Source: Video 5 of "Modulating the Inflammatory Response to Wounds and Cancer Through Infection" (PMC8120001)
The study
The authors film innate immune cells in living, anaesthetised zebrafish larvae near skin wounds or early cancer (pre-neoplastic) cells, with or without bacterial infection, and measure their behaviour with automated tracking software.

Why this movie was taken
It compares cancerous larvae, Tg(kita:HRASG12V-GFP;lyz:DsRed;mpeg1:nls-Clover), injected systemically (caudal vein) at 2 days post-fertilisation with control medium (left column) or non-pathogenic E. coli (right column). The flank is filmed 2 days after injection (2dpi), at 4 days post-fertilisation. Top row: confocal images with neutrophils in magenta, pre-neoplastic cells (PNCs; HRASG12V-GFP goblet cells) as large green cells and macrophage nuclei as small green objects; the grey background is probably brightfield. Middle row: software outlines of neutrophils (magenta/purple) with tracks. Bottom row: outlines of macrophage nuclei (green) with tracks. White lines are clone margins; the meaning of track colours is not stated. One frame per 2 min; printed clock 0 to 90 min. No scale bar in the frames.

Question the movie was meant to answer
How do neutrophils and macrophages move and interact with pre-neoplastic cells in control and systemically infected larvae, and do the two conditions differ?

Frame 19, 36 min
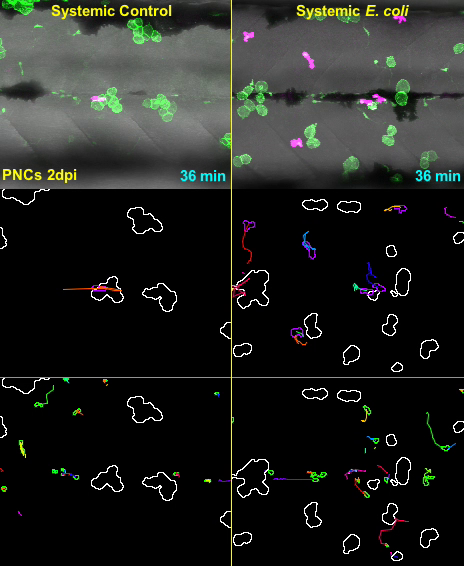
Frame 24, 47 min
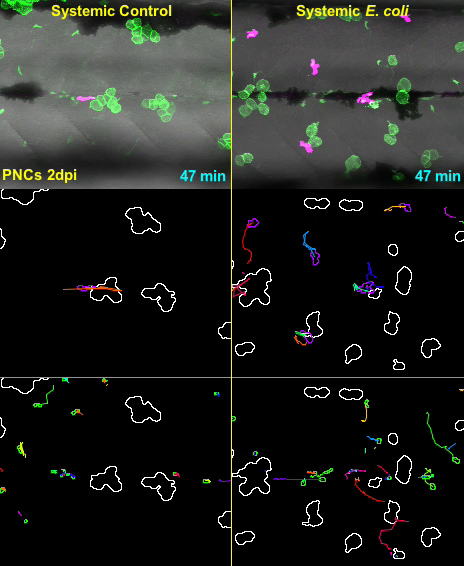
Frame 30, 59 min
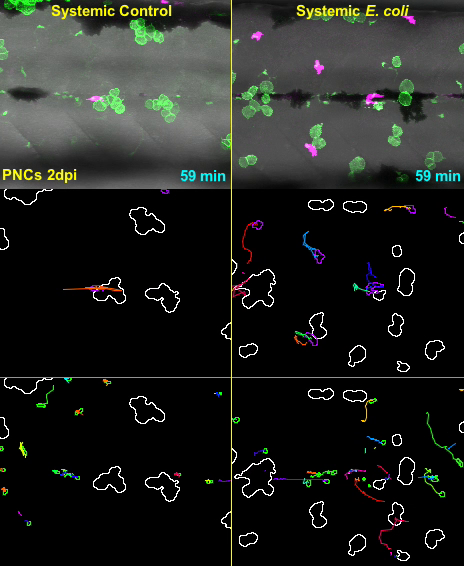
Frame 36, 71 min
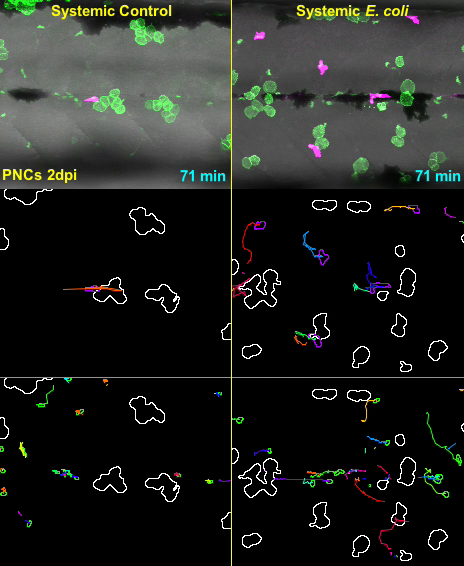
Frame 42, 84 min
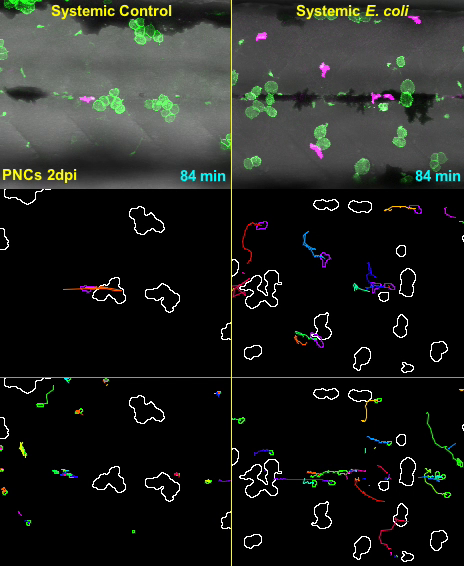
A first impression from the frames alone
Fine GFP/Clover specks appear during neutrophil contact and are not visibly cleared. Seen: tiny bright specks lie in a loose row beside this cell from about 34 min, when the neutrophils overlap it. Similar specks are still there at 75 to 90 min, after contact is lost, although macrophage nuclei sit nearby. Knowledge: leukocytes can take pieces from pre-neoplastic cells, and macrophages usually clear debris quickly. Inference: the specks may be membrane fragments pulled off the target, retraction remnants, or pieces of a dying macrophage nucleus. Their persistence beside phagocytes is the unexplained part. Both markers share a spectral range, so the source is unresolved.

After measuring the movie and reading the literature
Specks stay put while the larva slides past
Three tiny bright dots beside one early cancer cell are real, but all three stay fixed in the microscope's view while the larva drifts past them, so they are unlikely to be tissue fragments that phagocytes failed to clear; what they are made of is unknown.

What cannot be tested comes first: the movie has no z-stack and no separate channels, so neither the depth nor the material of the specks can be measured.

The first reader saw bright specks beside a small pre-neoplastic cell, appearing as neutrophils touched it and never cleared. The specks exist: three spots of 1-3 pixels, lasting to the end.

Their motion argues against the reading. The infected larva drifts to the right; the target cell and other clones shift 17-18 px, and so does the pigment just beside the specks. The specks do not. Measured without pixels next to the cell margin, 3 of 3 have slopes within 0.06 px per frame of zero, where tissue moves at 0.26-0.45; their scatter is 0.13-0.49 px in image coordinates and 0.83-4.17 in tissue coordinates. As a control, 25 of 33 speck tracks in the panel move at 0.21 px per frame or more. Eight are slower: these three and five others whose kymographs slant with the tissue and look like tracking errors.

This offers a simpler account of the timing. Each speck emerges as the cell's trailing margin passes. Contact with a neutrophil spans frames 17-31, and the specks separate cleanly at frames 17, 27 and 34, so timing alone does not separate uncovering from contact. The motion does: fragments in the tissue should have drifted. If the specks lie outside the larva, no failure of clearance is needed.

The likely reading, which is inference, is material on a stationary surface such as the agarose or the dish. Against plain dust, speck 3's site was open in frames 1-6 and looked empty, so the cell may have left something there, or focus changed. Against GFP material, the specks are achromatic in 29 of 54 clean speck-frames. Compression ghosts are unlikely: no speck pixel repeated its value in 14 successive pairs.

All this rests on one cell in one movie. Seven bands through other clones show no such trail, and the other movies opened do not provide a test.

The paper does not report it: no text match, and Figure 3 shows this larva before the specks. Figure 4 and the supplement add nothing. Nearest is PMC3001901, where neutrophils break fragments off such cells, but those end up in leukocytes.

Verdict: specks real, interpretation not supported, best treated as a mounting and drift artefact.

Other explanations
1. PNC fragments pulled off by neutrophils and lying in the tissue (about 0.05). For: contact at frames 17-31 overlaps the clean emergence of the specks; fragment-taking is published. Against: 3 of 3 specks do not drift with the tissue. Not excluded: neutrophils loosened material that then stuck to the mount.

2. Attached tether or retraction fibre (below 0.05). For: linear row. Against: the specks hold their positions while the gap to the cell grows.

3. Dying macrophage nucleus (below 0.05). For: a faint green lobe under the cell leaves at about frames 11-13. Against: specks 2 and 3 emerge 10-20 frames later, fixed in the image and often achromatic.

4. Unrelated particle in the mount (about 0.4). For: fixed and often achromatic (29 of 54 clean speck-frames). Against: speck 3's site looked empty in frames 1-6, unless focus changed. A camera or scan defect is less likely for the same reason.

5. Compression ghosts (below 0.05). For: ghosts stay at fixed positions. Against: at 5 speck pixels, 0 of 14 successive frame pairs repeat exactly.

6. Autofluorescent pigment cell (below 0.05). Against: the adjacent pigment patch drifts.

7. A particle crawling through tissue at exactly minus the drift (below 0.05): needs a coincidence in all 3 specks.

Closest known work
Nearest opened: PMC3001901 (passages). Same HRASG12V goblet-cell/melanocyte model; neutrophils break off small fragments of V12RAS cells, tethers form, debris is found inside leukocytes. Differs: those fragments lie in leukocytes; these specks do not move with the larva. PMC8664939 (passages opened): EGFP-KRasV12 zebrafish epidermal cells pinch off apical membrane; fragments of dying cells are quickly engulfed. Differs: no deposit on the mount in the passages read. PMC11471799 and PMC6224566 (not opened, search listings only): apical extrusion of transformed epidermal cells. Left as new: only a stationary row beside one cell, whose nature is unknown.

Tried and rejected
My first draft called speck 1 clear before contact; with margin pixels left out, its first clean frame is 17, so a pre-contact origin is not shown. Early speck 2 and 3 positions in a check could include cell-margin pixels, so all three were remeasured. A detector of persistently bright fixed pixels gave dozens of hits in static panels and was dropped for slope against drift. Five other low-slope tracks were checked and look like linking errors. Phase-correlation drift failed on a software argument; patch matching replaced it. One brightfield patch gave erratic matches. Searches for debris left on agarose found nothing relevant.

